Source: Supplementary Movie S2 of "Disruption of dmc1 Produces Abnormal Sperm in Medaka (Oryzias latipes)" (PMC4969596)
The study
The authors use TALENs to delete 11 nucleotides in exon 3 of dmc1, which encodes a recombinase used in meiosis, in the fish medaka (Oryzias latipes). They then examine the testes and semen of homozygous mutant males against wild type.

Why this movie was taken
It belongs to the tests of sperm vitality. Semen was diluted in 1% BSA and observed immediately under an Olympus IX51 microscope; software measured swimming velocity, lateral head displacement and beat-cross frequency. Two panels are shown side by side, labelled WT (left) and mutant (right, taken to be dmc1-/-). No fluorescent marker is mentioned for this test; colours and background differ between panels and report no label. No clock or scale bar is visible, and frame interval and magnification are not given. The text cites two movies, one about swimming and one about flagella; this file is numbered second, but its first and last frames are low-magnification fields, so which citation it matches is unsure.

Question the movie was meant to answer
How do sperm in wild-type and mutant semen compare in their movement?

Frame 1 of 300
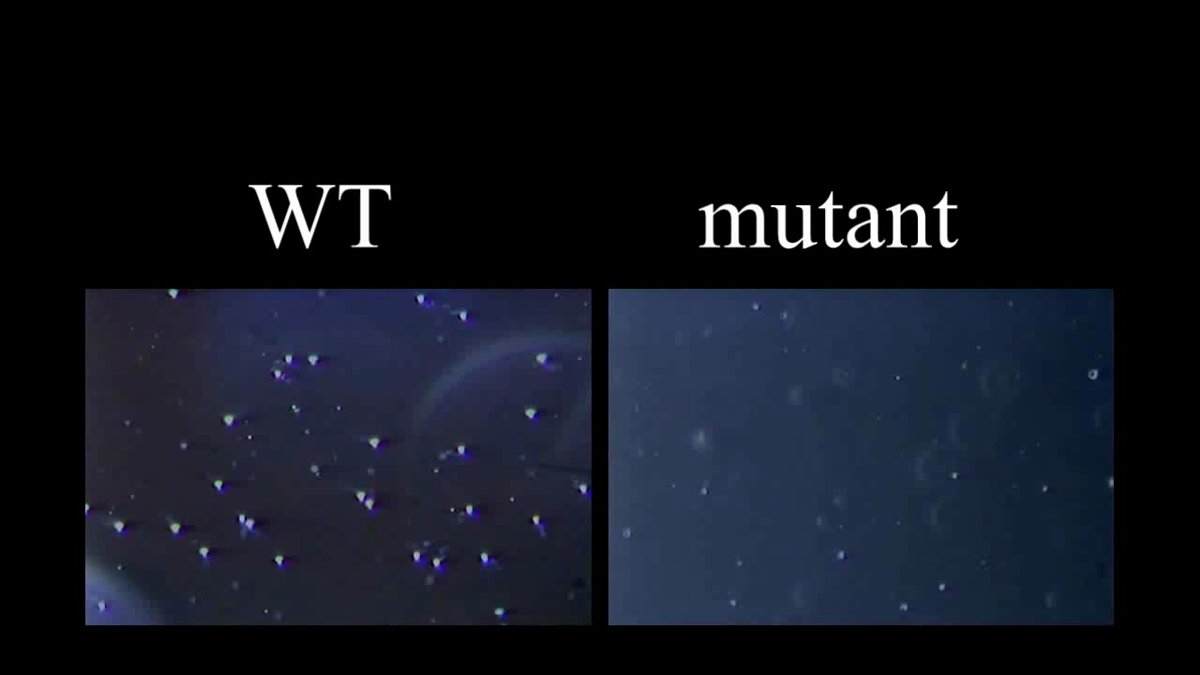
These are sperm from two medaka males, just diluted in 1% BSA. A fish sperm is a small head of packed DNA, a short midpiece with mitochondria, and one flagellum whose dynein motors burn ATP to bend the axoneme and push the cell forward. In teleosts generally, sperm lie quiet in the testis, start swimming when released and diluted, and must reach the egg's micropyle before their energy runs out.

Dmc1 acts much earlier. In meiotic prophase it loads onto broken DNA and drives strand invasion between homologous chromosomes, allowing crossovers and orderly segregation. It is not a known flagellar part, so any swimming defect in the mutant would probably be indirect, arising from faulty meiosis and abnormal spermatids. The test is whether cells that still reach the semen can swim.

At the start, wild-type semen holds a few dozen bright, similarly sized bodies, most likely sperm heads, some in pairs or small groups, and a few carry faint streaks that may be flagella. Mutant semen shows fewer, fainter and more uneven particles, several of them ring-like and out of focus, so some may be debris or misshapen cells. That fits poor sperm output, but focus, lighting and dilution differ between panels. One frame cannot show who is moving.

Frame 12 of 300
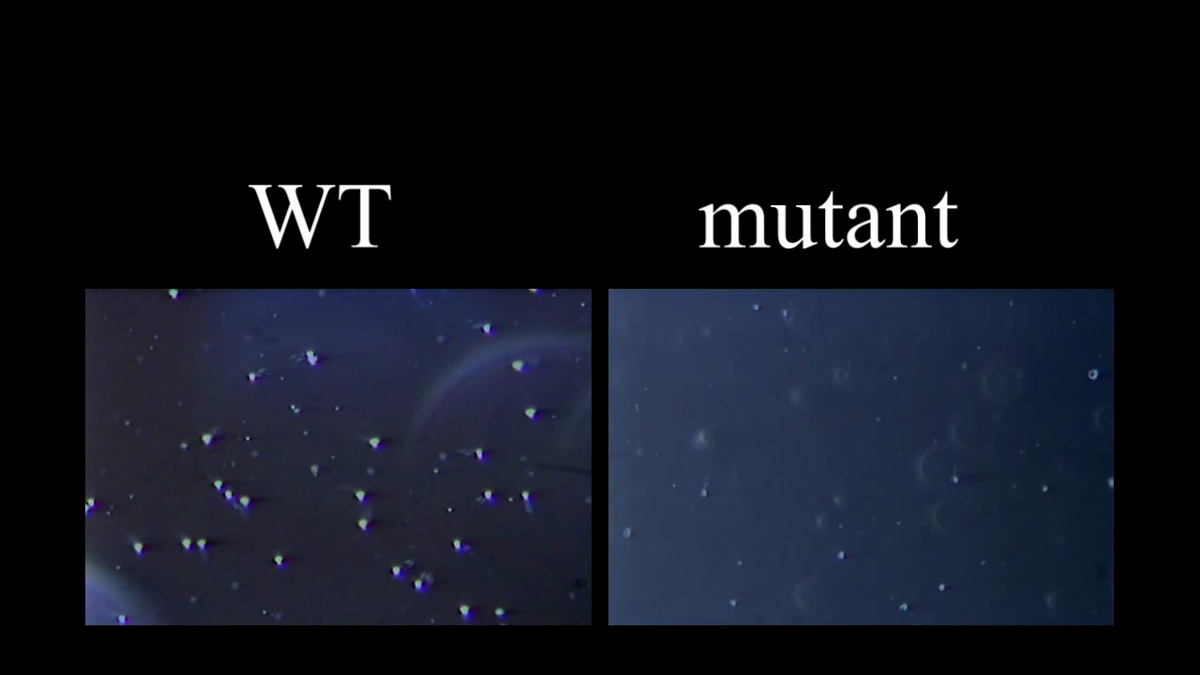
Many wild-type sperm are swimming, so their axonemes are powered and bending well enough to give forward thrust. Heads travel about two to three head-widths on independent courses, some toward opposite sides of the field, while neighbouring heads and small particles stay put. Fluid drift would carry them all together, so this is self-propulsion. One sperm leaves a close partner that does not move, and faint streaks trail several swimmers. These are probably beating flagella, blurred by their speed. A few wild-type heads hold their position, perhaps stuck to the glass or inactive.

In mutant semen most particles keep their place, but three small bodies with a thin projection or streak behind them shift by roughly a quarter to half a wild-type head-width while fixed neighbours do not. Two move away from a clear projection; the third, near the field's edge, has a blurred one. They are probably sperm, already moving but far more slowly than wild-type cells. So brief a stretch cannot yet exclude local drift.

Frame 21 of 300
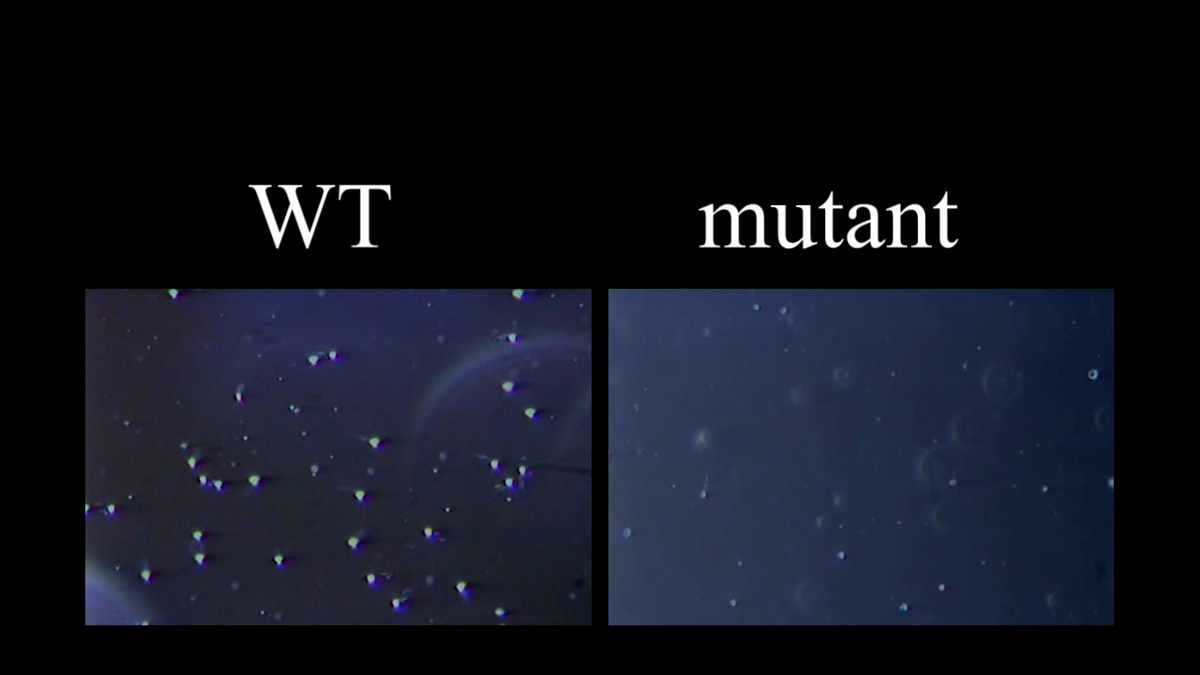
Wild-type sperm keep swimming at a steady pace, which means their dyneins are turning ATP into regular bending waves. The swimmers cover roughly two to three head-widths over this stretch, on nearly straight or gently curving paths. Each clear streak points away from the direction of travel: cells heading in opposite directions trail streaks on opposite sides. This supports the reading that the streaks are beating flagella pushing the cells head first. Two swimmers pass close together and separate, so they are not bound to each other. Several heads stay in place, and at least one has a faint, straight, thin extension that may be a flagellum not beating.

In mutant semen the same three bodies keep creeping. The faster moves about half a wild-type head-width, the one with the clearest projection only a fraction of that, and the third edges toward the border of the field. Fixed neighbours again hold their places. These cells have apparently built a flagellum, but it drives them at only about a fifth of wild-type pace or less.

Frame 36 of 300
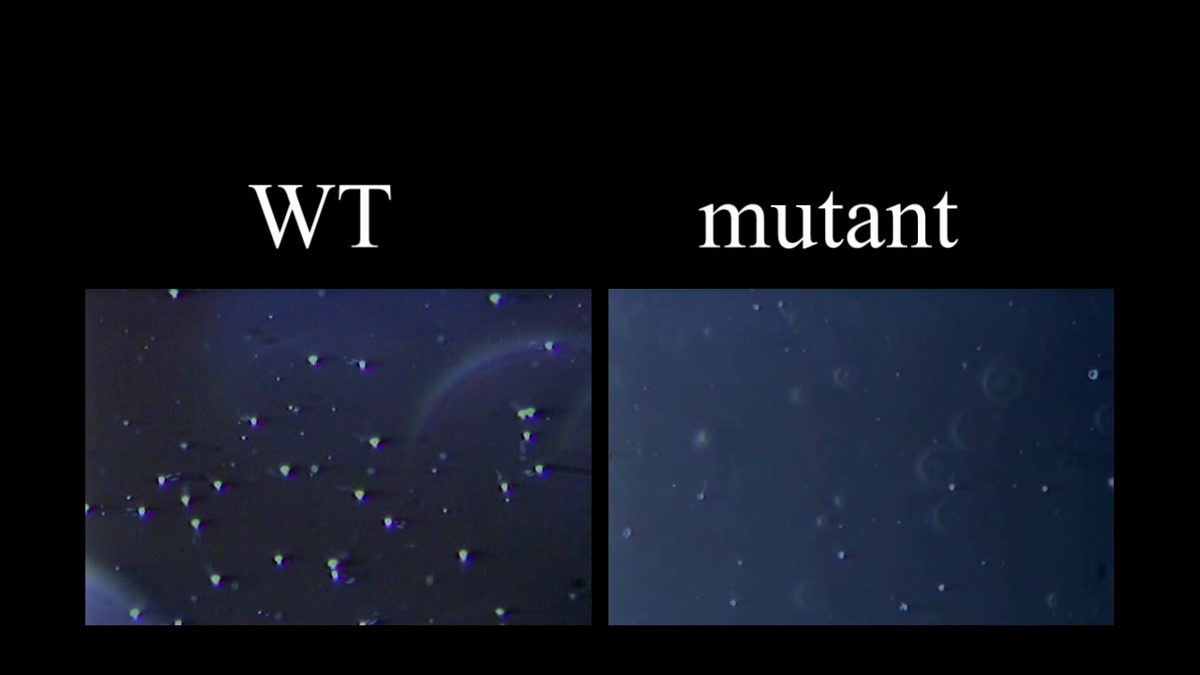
Wild-type sperm are still propelling themselves without obvious slowing, with active cells covering roughly two to four head-widths. One sperm bends its course, heading first along one line and then turning to the side, and its flagellar streak swings round to stay behind the head. The cell is therefore steering by a change in its own thrust, probably a more asymmetric beat or contact with the glass. In zebrafish sperm, raised flagellar calcium makes the beat asymmetric and the path curved [PMC11178939], but this movie does not test it. Two swimmers overlap and then part on diverging paths, while another two converge until almost touching; their separate courses suggest a chance meeting. Some heads stay fixed throughout, including two with faint, straight extensions, which fits sperm that are stuck or not beating.

In mutant semen the three tailed cells go on moving slowly, each covering about a third to nearly a whole wild-type head-width. One begins to bend its course with the projection still behind it. Two different headings now appear, while the bodies around them stay fixed, so one shared current does not explain the motion; weak flagellar thrust is likelier.

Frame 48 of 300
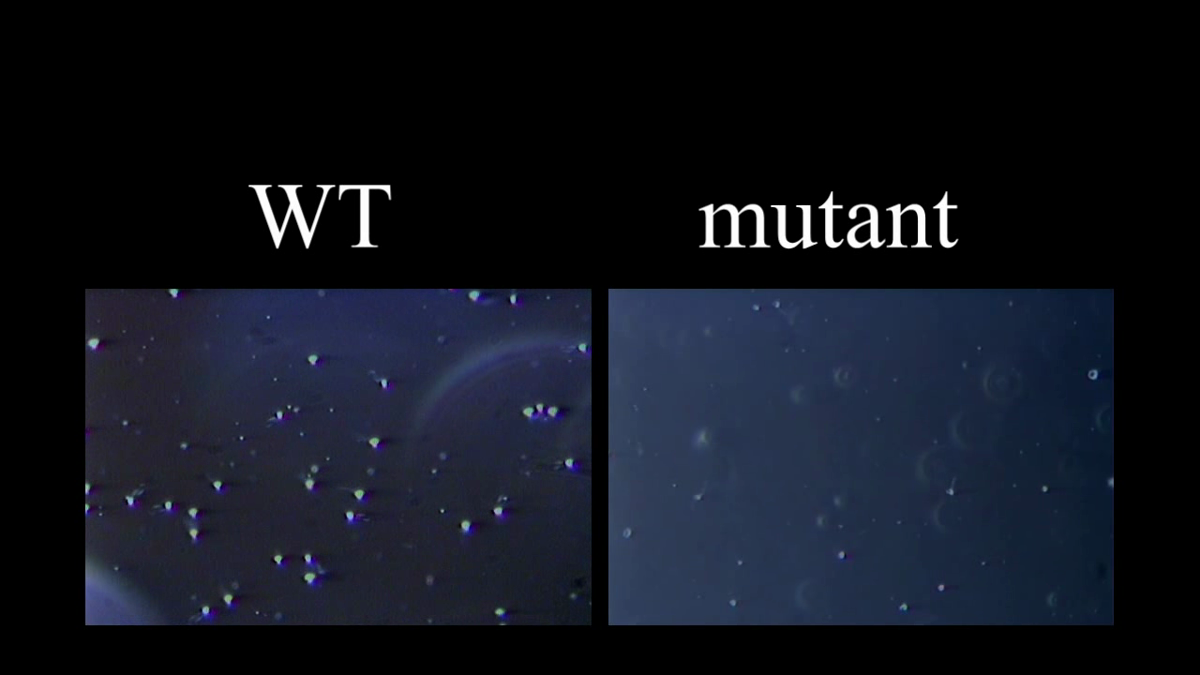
Wild-type sperm keep swimming as independent cells, and their encounters show that they seldom bind one another. Two swimmers on roughly perpendicular courses reach the same stationary head: one crosses over it and leaves on the far side, and the other comes up between them. Neither is stopped, and the stationary head is not dragged along, so they probably pass at slightly different depths. The pair that nearly touched earlier overlap and then separate while both travel the same way, which supports a chance meeting. Another sperm swims past a tiny particle that stays put, ending with it beside its flagellum, again ruling out flow. Active cells still cover about two to three head-widths, with no sign of energy running out.

In mutant semen the faster tailed cell now shows a distinct projection straight behind it as it moves about half a wild-type head-width. The slower one covers about a third and curves gradually, its projection tilting to follow. The third, near the field's edge, trails a long thin line. Slow, tail-last travel by all three fits weakly beating flagella, although no beat is resolved.

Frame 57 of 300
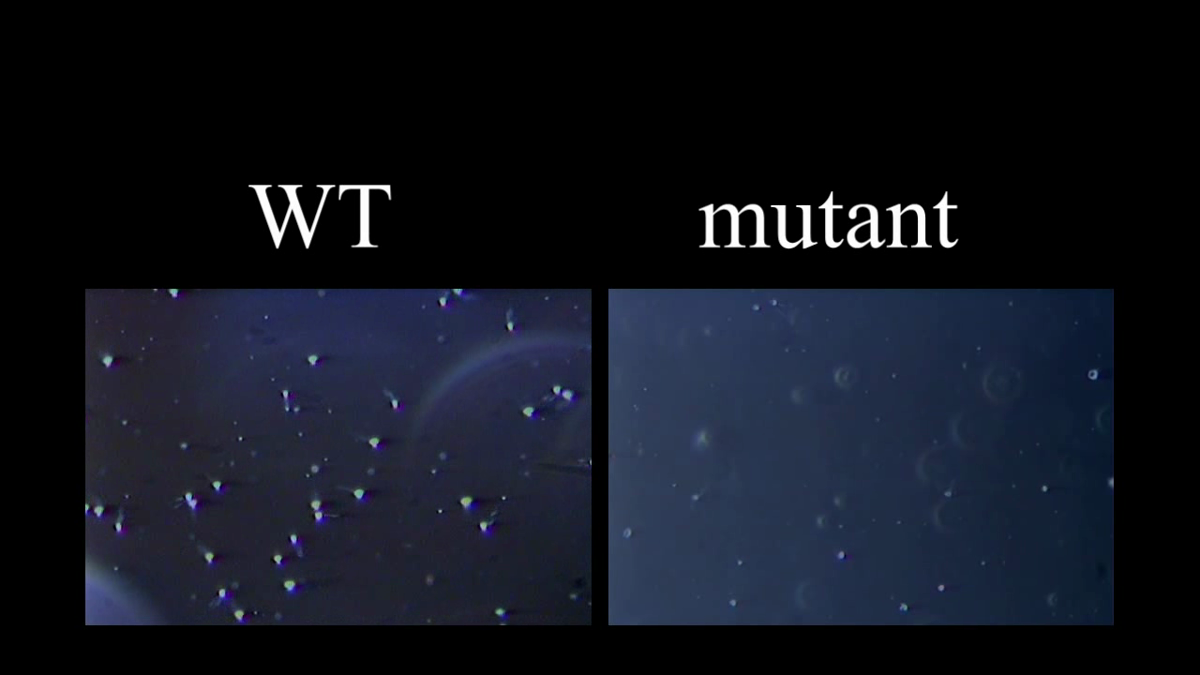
Wild-type sperm are steering as well as propelling themselves. One reaches two tiny particles, pivots through roughly a right angle and leaves past them, its flagellar streak swinging round behind the head while the particles stay put. This is the cell that was already curving the same way before it got there, so a lasting asymmetric beat is likelier than deflection by contact. Another sperm curves more gradually with no obstacle in sight, so bumping is not required. Two swimmers leave a stationary head side by side on nearly parallel courses; swimming sperm can align hydrodynamically, but chance is enough here. Speed also varies: many cells cover two to three head-widths, while one manages only about one, so the population is not simply active or immotile. Another swims out of the field, its flagellum still visible at the edge.

In mutant semen the three tailed cells continue on their own headings. The faster moves about half a wild-type head-width; the other two move about a third to a half, and the slowest has turned from its earlier course. Their projections look fainter or sharper from moment to moment, but the heads keep advancing, so fading of the projection does not mean the cell has stopped.

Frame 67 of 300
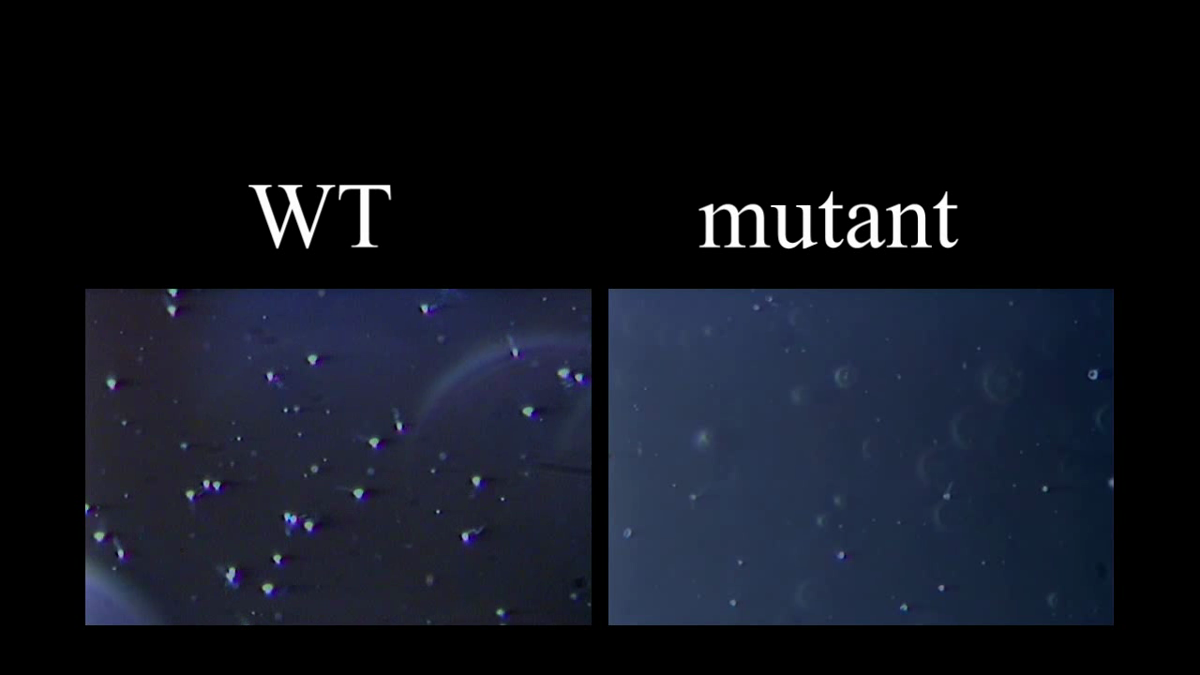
Wild-type sperm keep turning without needing an obstacle. The cell that pivoted beside two tiny particles has left them behind, yet its heading keeps bending the same way and its flagellar streak swings round behind it. This favours a sustained asymmetric beat over simple deflection by contact, though swimming close to the glass can also curve a path.

Encounters remain brief. Two swimmers overlap and cross, one continuing sideways as a third cell comes up to meet it. Another swimmer separates from its close neighbour and reaches a stationary head, with its flagellum trailing behind. Active cells cover about two head-widths, with no obvious slowing.

In mutant semen the tailed cells still creep, by about a quarter of a wild-type head-width for the two inside the field and somewhat more for the one near its edge. The faster one's projection is distinct again and lies behind it. Its neighbours do not move or change focus, so passive tilting in a current explains this less well than a feeble flagellar beat.

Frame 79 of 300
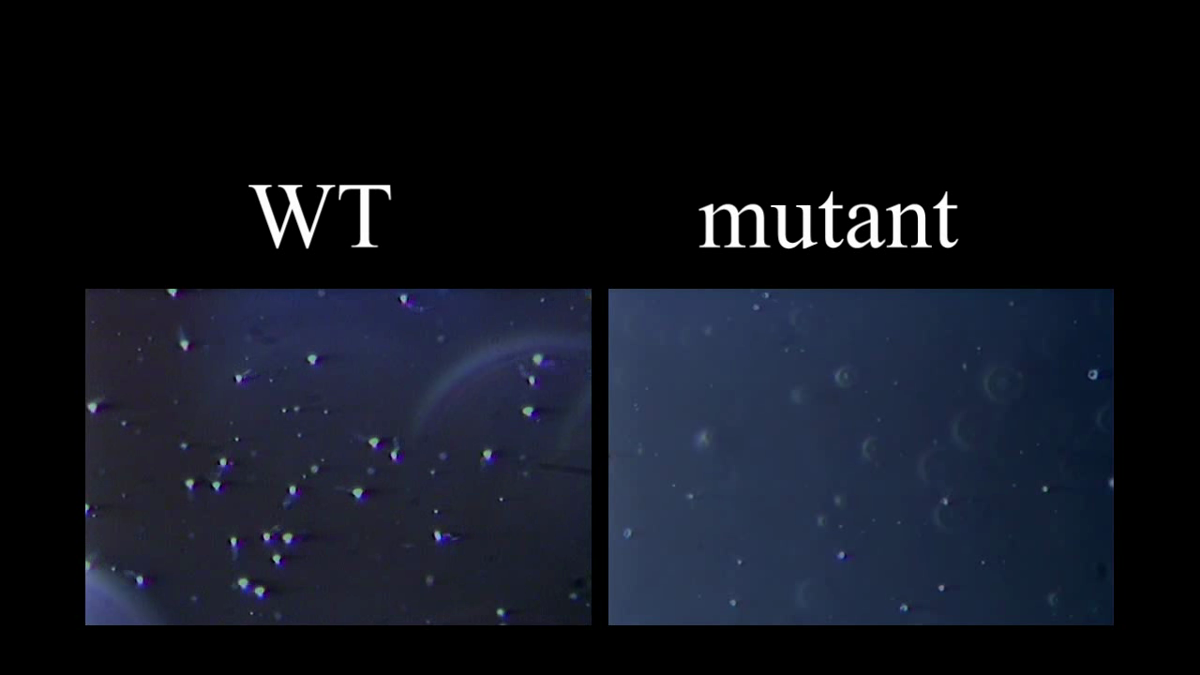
Wild-type sperm keep meeting and parting under their own thrust, so even crowded cells remain independent swimmers. Two overlapping pairs split in opposite directions, and one released cell immediately crosses another swimmer and moves on. A third sperm slides past a stationary head with its flagellum trailing, leaving that head in place.

The cell that turned beside the tiny particles still curves the same way, far from any obstacle, which strengthens the case for a lasting asymmetric beat or steering by the glass. Another sperm bends its path gradually, its flagellum swinging round behind it. One slow cell advances only about a head-width while active neighbours cover two to three, so vigour varies.

In mutant semen the faster tailed cell moves more than half a wild-type head-width and the slower about a third, now on clearly different headings, while their neighbours stay fixed. The faster one's projection fades as it moves, so visibility of the flagellum is a poor guide to whether it is working. The cell near the field's edge continues outward with its projection behind it.

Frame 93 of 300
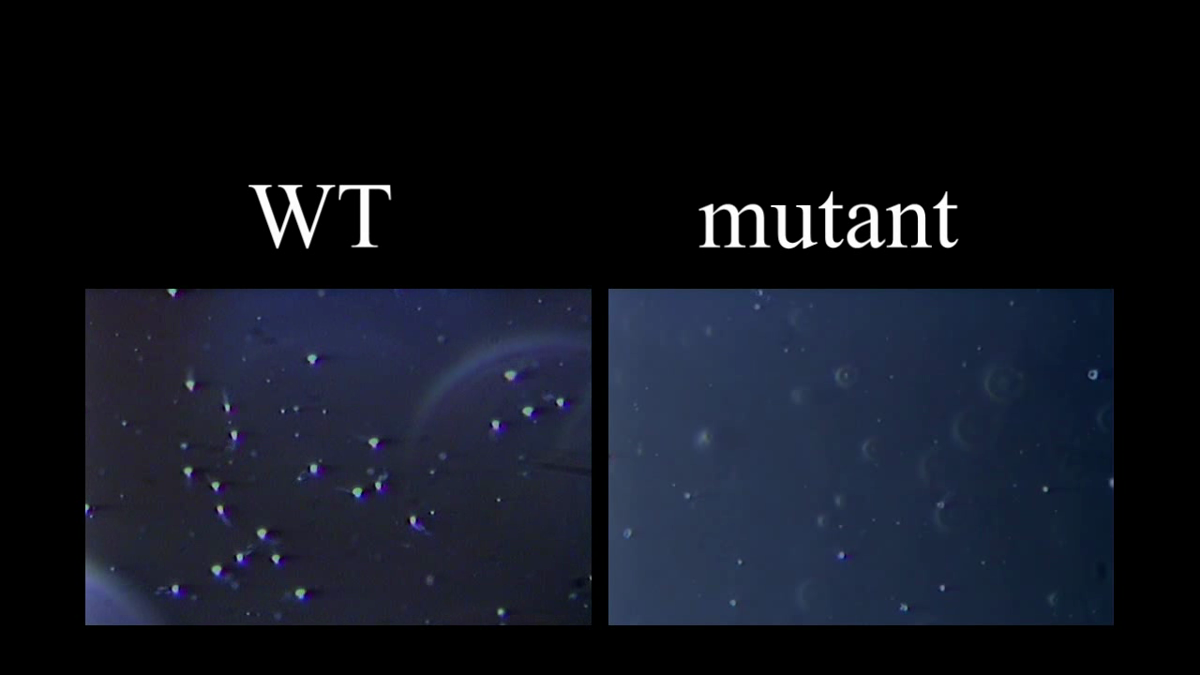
Wild-type sperm combine strong thrust with persistent turning. The cell that curved beside the two tiny particles has kept bending the same way and now comes back onto its earlier course, closing a circle about six head-widths across. Its flagellar streak has moved round to stay behind the head all the way. An uneven beat would do this: in other sperm, an asymmetric, planar beat gives a circular path [PMC8249298], and the nearby glass may help. It now faces a second sperm swimming the opposite way, a geometry that flow cannot explain. Two touching cells part in opposite directions, and a loose group breaks up as two members swim off, leaving one fixed head. Most active cells cover two to four head-widths, while a slow one manages only one to two.

Another sperm swims over a tiny particle and onto a faint, round body. The particle ends beside its flagellum, perhaps nudged slightly backward, as a beating tail driving fluid rearward could do.

In mutant semen the faster tailed cell moves about two-thirds of a wild-type head-width and the slower about a third, on different headings. The third has reached the edge of the field and is leaving it, its tail still behind. The bodies beside them hold still, which favours weak flagellar propulsion over drift.

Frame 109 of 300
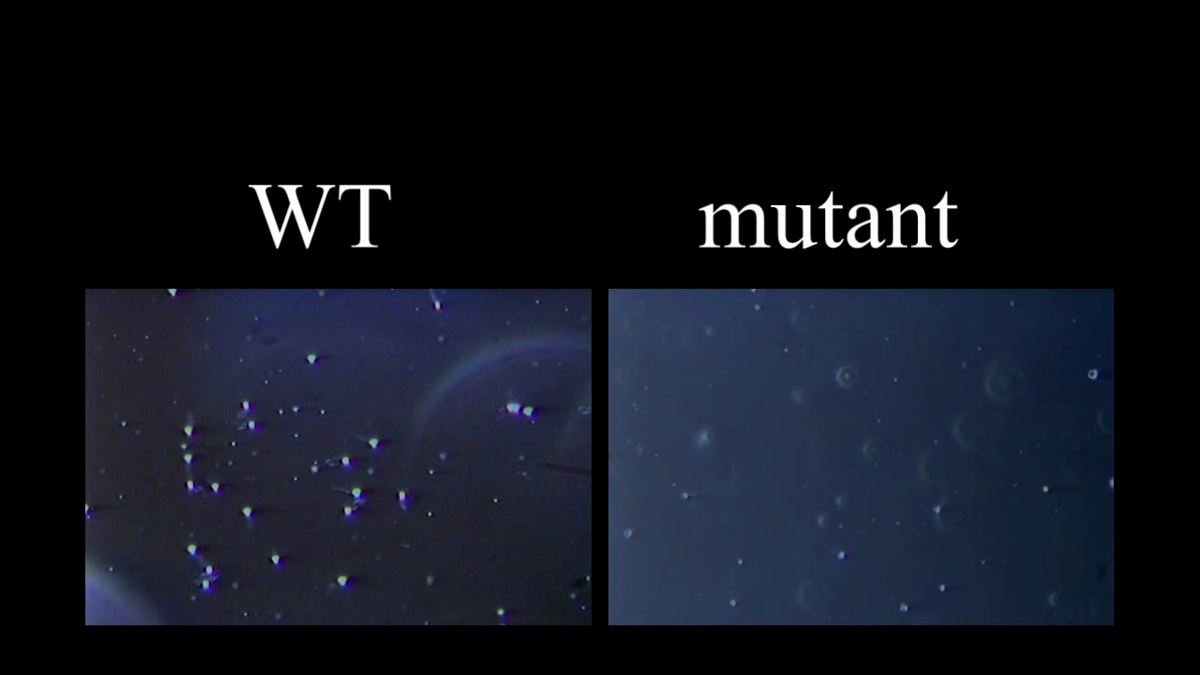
Wild-type sperm pass even head-on partners without binding or rebounding. The two facing cells meet, overlap and exchange places; the one from below now leads upward with its flagellum behind it, while the circling cell veers sideways, the same way it has been turning since before they met. The encounter therefore did not reset its beat, and the two probably slid past at slightly different depths. Another sperm leaves the faint round body, which stays put along with the tiny particle beside it, giving no further support to my suggestion that its tail nudged that particle. A third slips around the fixed head with the straight extension, and a fourth passes a stationary neighbour while curving sideways. Two swimmers converge from different sides and overlap beside another fixed head.

Most active cells still cover about two to four head-widths, with one slow cell managing between one and two. One swimmer leaves the field while another enters with its flagellum trailing, so thrust is not visibly fading.

In mutant semen the two tailed cells still in the field keep creeping, the faster by about two-thirds of a wild-type head-width and the slower by about a quarter, each with its projection roughly behind.

